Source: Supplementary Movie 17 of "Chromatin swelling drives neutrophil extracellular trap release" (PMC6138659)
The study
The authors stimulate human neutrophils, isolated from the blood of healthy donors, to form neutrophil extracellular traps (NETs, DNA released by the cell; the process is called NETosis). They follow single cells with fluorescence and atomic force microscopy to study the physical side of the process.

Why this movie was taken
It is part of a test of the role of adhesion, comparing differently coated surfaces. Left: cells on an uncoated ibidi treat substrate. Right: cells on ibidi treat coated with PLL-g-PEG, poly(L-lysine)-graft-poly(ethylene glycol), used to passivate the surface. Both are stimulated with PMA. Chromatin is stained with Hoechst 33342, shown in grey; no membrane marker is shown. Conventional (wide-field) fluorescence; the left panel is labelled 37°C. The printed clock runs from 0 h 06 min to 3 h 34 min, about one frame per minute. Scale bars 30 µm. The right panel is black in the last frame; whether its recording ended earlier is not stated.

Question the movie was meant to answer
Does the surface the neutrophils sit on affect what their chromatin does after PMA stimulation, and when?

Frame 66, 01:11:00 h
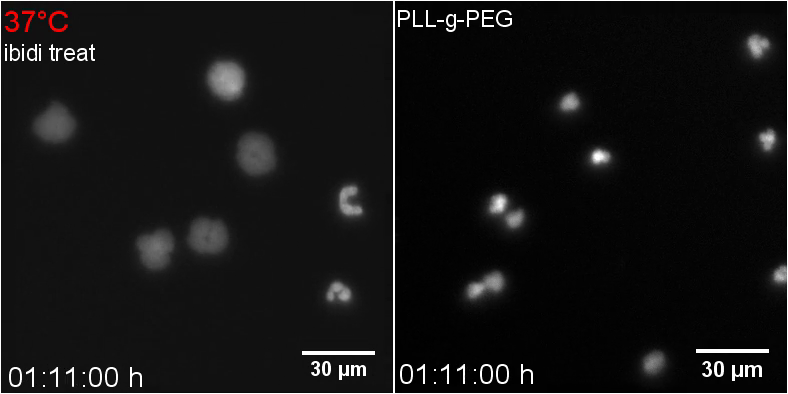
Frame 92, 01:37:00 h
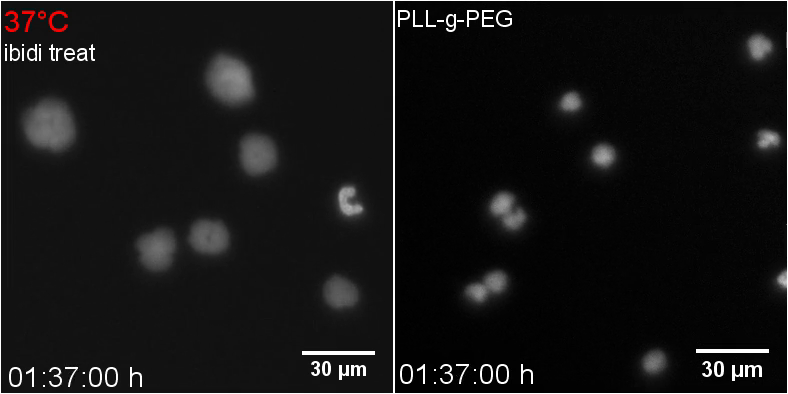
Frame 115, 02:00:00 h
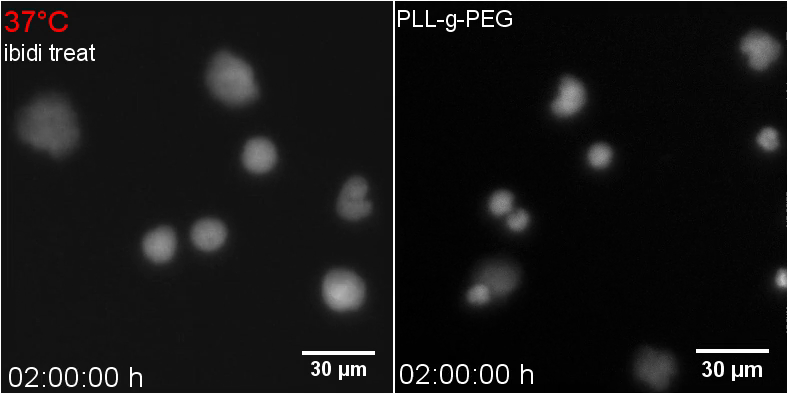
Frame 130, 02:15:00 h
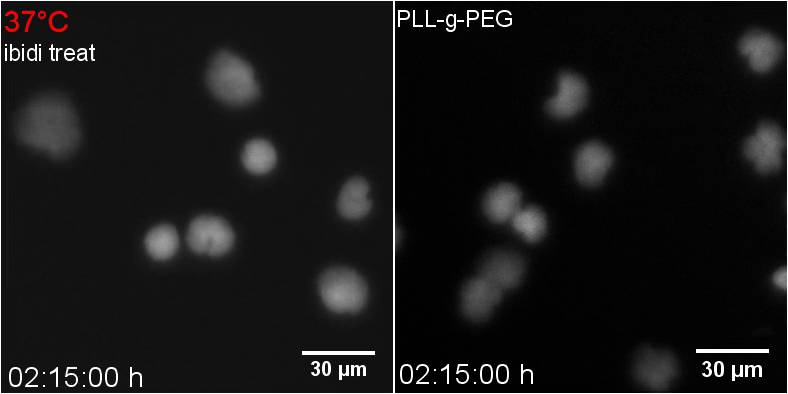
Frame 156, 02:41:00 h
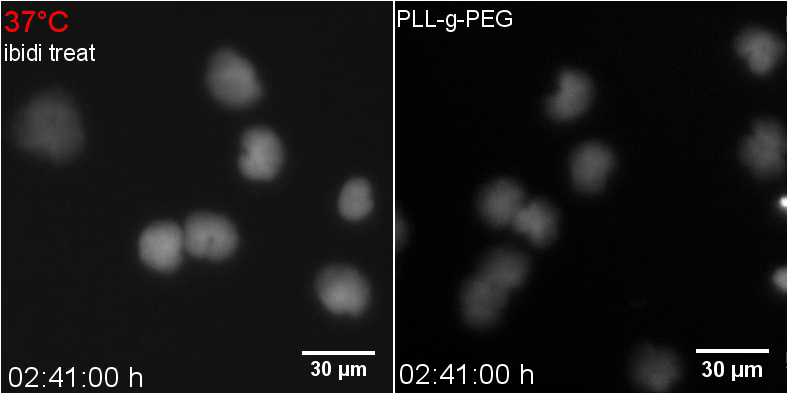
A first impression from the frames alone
Chromatin may expand minutes before the Hoechst gain, so bursting could have two separable steps. Frames show: at 1 h 58 min this nucleus is already enlarged and irregular but dim, and at 2 h 00 min it is clearly brighter and about as large or larger. The bottom-edge cell and the first-bursting lower-pair member also expand, yet stay dim in the sampled frames, while the central and upper-middle clouds look bright after expansion. Known: Hoechst 33342 crosses membranes but is kept partly out of live cells, including by ABC efflux transporters. Inference: DNA may break out of its nuclear or cortical confinement first, and the plasma membrane may lose its dye barrier or efflux a few minutes later. That would challenge the notes' reading that membrane failure triggers the expansion. It would also mean the dye jump marks a different event from the size jump.

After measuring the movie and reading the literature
DNA bursts open, then brightens within a minute
When the DNA of a dying neutrophil bursts outward, its size usually jumps ahead of its dye signal, but by about one frame (a minute) or less, and the timing fits one rupture followed by slower dye binding better than two separate steps.

At the end of NETosis the swollen chromatin of a PMA-treated neutrophil suddenly bursts outward. The first reader saw a nucleus on the passivated surface that was large and dim at 1 h 58 min and bright at 2 h 00 min, and proposed that DNA breaks out minutes before the membrane loses its dye barrier.

The tests that would decide the mechanism (an impermeant dye with a membrane marker, an efflux inhibitor, faster imaging) cannot be run on these files. What follows is timing only.

The large-but-dim state is real. In frame 113 the chromatin has made 68% of its area step but 14% of its dye step; one frame later 80% and 75%. Neighbours do not change. But the delay is a frame or less, and the two comparison cells said to stay dim do gain total dye.

Area is ahead of dye in 9 of 12 isolated cells here: 6 of 7 on ibidi treat and only 3 of 5 on PLL-g-PEG. Three cells show dye level or ahead. Elsewhere it is ahead in 33 of 34 bursts in Movie 3 and 9 of 9 in Movie 12, but mixed in three Movie 7 PMA cells, one reversed, where dye gain is small. The left panel shares cells with Movie 12 and apparently Movie 3, so these are not all independent.

Does this mean two steps? A minutes-long delay would leave expanded cells without added dye in the following frame. None of these 12, 34 or 9 bursts does so: at least 55% of the dye step is complete by then. In Movie 3 a delay model fits best at zero delay with uptake over about 0.9 min; 12 s is worse, 6 s only slightly. The model is simple: some cells brighten faster than it allows, and it was not fitted to PLL-g-PEG cells. One earlier swelling inside an intact cell produced no total gain, which weighs against simple dequenching but is one cell.

The best reading, at about 75%, is one rupture that starts both processes: chromatin springs out in seconds and Hoechst takes a minute or two to bind. Dye entry from the medium is inferred; whether dye remained there is not stated in what I read. This is compatible with, but does not prove, the authors' reading that the membrane breaks at the second area rise.

The paper plots area and normalises intensity; I did not find the dye lag there. Dye access as a mark of membrane breakdown is already used (PMC5423591). What is left is a small practical point: in these movies, take burst time from area, not brightness.

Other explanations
1. Dequenching or better dye access as chromatin dilutes or meets a new ionic medium, without dye from outside: about 13%. For: would also follow expansion; Movie 7 bursts gain little, so gain varies between preparations. Against: the earlier in-cell swelling gives no gain (one cell). Not tested directly. 
2. DNA escape precedes barrier loss by a few seconds: about 6%. For: area-ahead frames. Against: zero lag fits best; 12 s is clearly worse, 6 s only slightly. 
3. The first reader's lag of minutes: about 1%. Against: dye step at least 55% done in the second frame in 12 of 12 cells here, 34 of 34 in Movie 3, 9 of 9 in Movie 12. 
4. Focus, illumination or motion blur: about 3%. Against: neighbours flat, fixed-aperture totals, sustained step, repeats. 
5. Loss of efflux as main cause: about 2%. Not separable from rupture here; no inhibitor used.

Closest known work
Nearest: PMC6138659 (opened, passages and figures): same cells, area jump at t3 taken as membrane rupture. Left as new: only the small dye-behind-area offset. 
PMC5423591 (opened, passages): live Hoechst + PI; DNA becomes PI-positive after cell-membrane breakdown. Same: dye access marks rupture. Differs: 15 min interval, no Hoechst step or lag in the passages read. 
PMC10285529, Trapalyzer (opened, passages): Hoechst + SYTOX Green; large, dim, impermeable cells form a class separate from permeabilised ones. Same: large, dim DNA can precede permeability. Differs: fixed time points, and I infer that class matches the earlier in-cell swelling, not the burst. 
PMC7132277 (could not be opened): recalled as ordering NETosis steps including permeability; a lead only. 
The other search hits were seen as openings only.

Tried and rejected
Left-panel apertures were first misplaced by about 42 px and redone (7 replaced by 15, 28), except the in-cell swelling control, which still rests on a check. Text/edge false events were discarded: two Movie 7 and one 23.5°C event passed the filter and were excluded by eye. Paired cells were not used for single-cell fractions. Fixed-lag model tested against zero lag. The count of 10 of 12 in my first version was wrong; a check gives 9 of 12. Confocal Movie 1 was too slow (2 min/frame) for this timing.

